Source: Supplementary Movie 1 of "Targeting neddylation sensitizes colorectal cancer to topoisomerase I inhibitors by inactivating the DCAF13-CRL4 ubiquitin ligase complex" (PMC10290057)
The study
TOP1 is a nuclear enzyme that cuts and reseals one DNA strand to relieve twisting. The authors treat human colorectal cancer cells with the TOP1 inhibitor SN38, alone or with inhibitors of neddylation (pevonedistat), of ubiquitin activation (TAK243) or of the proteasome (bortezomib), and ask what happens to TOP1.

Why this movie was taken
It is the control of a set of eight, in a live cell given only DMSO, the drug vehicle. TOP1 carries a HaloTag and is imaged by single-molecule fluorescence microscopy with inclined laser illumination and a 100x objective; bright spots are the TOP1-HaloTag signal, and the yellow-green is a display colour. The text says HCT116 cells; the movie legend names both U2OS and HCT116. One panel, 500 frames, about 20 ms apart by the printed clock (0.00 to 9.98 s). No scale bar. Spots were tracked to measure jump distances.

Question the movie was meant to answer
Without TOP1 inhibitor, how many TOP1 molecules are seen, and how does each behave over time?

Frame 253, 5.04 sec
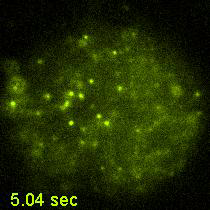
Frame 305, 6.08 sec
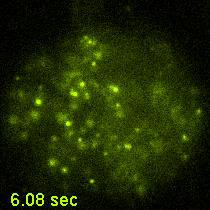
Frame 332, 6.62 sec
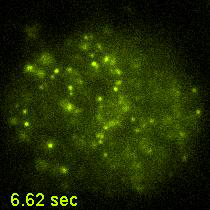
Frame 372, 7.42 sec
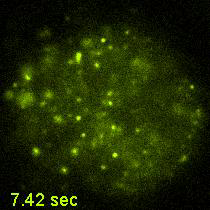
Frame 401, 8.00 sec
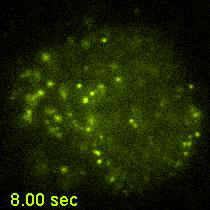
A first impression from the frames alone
One edge-bound TOP1 signal may last about 4 s while creeping along the rim, as a neighbouring edge spot stays still. Seen: a sharp spot is at this edge at 4.56, 4.84, 5.04, 5.12 and, dimmer, 5.70 s. One is there again at 5.98, 6.26, 6.62, 6.84, 7.12, 7.40, 7.68, 8.00 and 8.26 s, and perhaps 8.54 s. Its position moves steadily inward and upward by a few spot widths. The notes treated this as two visits (4.46-5.22 s and 6.16-8.4 s), but the sites nearly join up. Another edge spot just below barely moves from 6.08 to 7.40 s, so whole-nucleus drift or rotation is not a good explanation. Inference: if it is one molecule, it is the longest hold in this drug-free cell, longer than the 2.6 s maximum in the summary. The slow drift could be TOP1 riding a mobile peripheral chromatin segment, or TOP1 carried along DNA with a polymerase. A chain of replacements on one moving locus would look the same and would also be interesting.

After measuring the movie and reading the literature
Edge TOP1 spot: separate visits, one wandering
What looked like one DNA enzyme held for four seconds at the edge of one nucleus is at least four separate visits with empty gaps, and only the last, about 2.3-second visit wanders, by about 0.8 micrometres, while several other held spots in that nucleus stay put.

Tests that failed or could not be run come first. There is no second drug-free cell, no chromatin or envelope marker and no transcription block, so the cause is untested. Directed motion was tested and not found. This is one event in one cell.

The edge spot is real, but it is not one enzyme held for four seconds. Filling every frame of the gap shows at least four visits. The first, frames 221-262, is fixed to a fraction of a pixel. Fourteen dark frames follow, at or below 14 units against at least 39 throughout the hold. A blurred spot then arrives, sharpens for four frames and goes. After a second dark gap another sharpens for three frames and blurs. A last blurred spot sharpens at frame 309, about 0.4 um from the first site. The reader's refuting condition, empty gaps, is largely met, though the same protein may have rebound. Such returns are ordinary here: 51 of 94 holds in this nucleus had another visit close by within 60 frames.

Only the last visit, 1 of 4, creeps: 0.8 um by frame 424. A neighbouring edge spot and the landmarks measured move about a pixel or less, so bulk drift is not the cause. The path reverses, D is about 0.03 um2/s, and a random walk goes as far 8% of the time, or 30-43% within the two clean stretches. Polymerase transport would need about 1,000 base pairs per second (inference).

Identity is not secure even here. A second spot lies 4 px away in frames 353-371, and at 425 brightness falls by 40% with a 2.7 px step, a likely handover. The spot sits at or just outside the dim nuclear edge, so chromatin, envelope and perinuclear carriers remain open.

It is neither the longest hold (a still spot lasts 3.1 s) nor the most mobile by mean square displacement (2nd of 34). By net shift it is first of 491 filtered tracks in six movies, but five of those movies are drug-treated and the rank needs frames after 424.

The source paper pools all tracks in Fig. 3c, in bins too coarse to show this, and does not report it. The nearest paper opened, PMC10954219, shows low-mobility states of H2B and bound regulators, about six times less mobile on average at 0.6 s; ours was picked for moving. What is left as new is one example for TOP1, of low interest unless it recurs in untreated cells.

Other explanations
1) One molecule held about 4 s while creeping. Against: visit 1 does not move, two dark gaps, mobile spots arriving, 4 px offset. About 3% uninterrupted; about 10% if blinking or rebinding of the same protein is allowed.

2) Chain of replacements on one moving locus. For: four visits within about 0.5 um. Against: visit 1 is still, and revisits are common elsewhere (51 of 94). About 8%. Not separable without a locus marker.

3) Carried by RNA polymerase. Against: 0.8 um in 2.3 s is about 1,000 bp/s along straight DNA, more than ten times known human elongation (inference from established knowledge); motion also reverses. Under 2%.

4) Bulk drift or rotation. Against: neighbour and landmarks move about 1 px or less. Under 3%.

5) Local bending of the edge. For: the local half-edge did change earlier in the movie, from 92 px (frames 70-155) to 82-84 px (263-294). Against: it is 86-87 px after visit 4, so it did not retreat while the spot moved inward. Not measurable during the visit. About 10%.

6) Tagged material on the envelope or a perinuclear vesicle. For: position at or beyond the dim edge. Against: brightness and width like other single spots, arrival from a blurred state. About 25%, overlapping with the best explanation.

7) Identity swap in visit 4. A second spot at 353-371 and the dimming plus 2.7 px step at 425. About 40% before 424 and about 75% if frames 425-434 are included. If real, the single-molecule shift shrinks to 0.26-0.28 um per clean stretch.

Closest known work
Nearest: PMC10954219 (opened). H2B and bound regulators show two low-mobility states and switch between them; ensemble H2B MSD about 0.013 um2 at 0.6 s. Same kind of behaviour. Different: other proteins, an ensemble mean; our spot, picked out for its movement, is 0.076 um2, about 6 times higher.

PMC8373905 (opened): same group, TOP1-HaloTag in U2OS, jumps 0.1-1.2 um, immobilised by camptothecin. Same protein and method; no wandering held molecule or edge event in the passages read.

PMC6504897 (opened): nucleosome motion is confined (radius about 141 nm) and lower at the periphery. Our spot exceeds this.

PMC10575952 (opened): p53-HaloTag in U2OS-derived cells has a bound class with apparent D 0.079 um2/s from frame steps, plus slow and fast classes. So D about 0.03 is not beyond what is called bound elsewhere.

PMC535927 (abstract only): nuclear particles move along chromatin-poor tracks; a lead only.

Left as new: one example, in one untreated cell, of a TOP1 spot that wanders about 0.8 um in 2.3 s at the edge.

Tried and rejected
One 4 s hold: rejected by frame-by-frame fits and gaps. Directed creep: random walk not rejected, P = 0.08 overall and 0.30, 0.43 in the clean stretches. A special landing site: not needed, revisits in 51 of 94 holds. Whole-nucleus drift: landmarks still. Longest hold: rejected, (137,130) lasts 3.1 s. Most mobile hold: not by MSD, 2nd of 34 in this cell. Edge retreat carrying the spot: not supported, but not measurable during the visit. Creepers elsewhere: those viewed mostly look like linking across crowded spots. The feature at (94,144) was not counted as a hold because it is broad and lasts nearly all the movie. Searches found no report of this TOP1 behaviour.

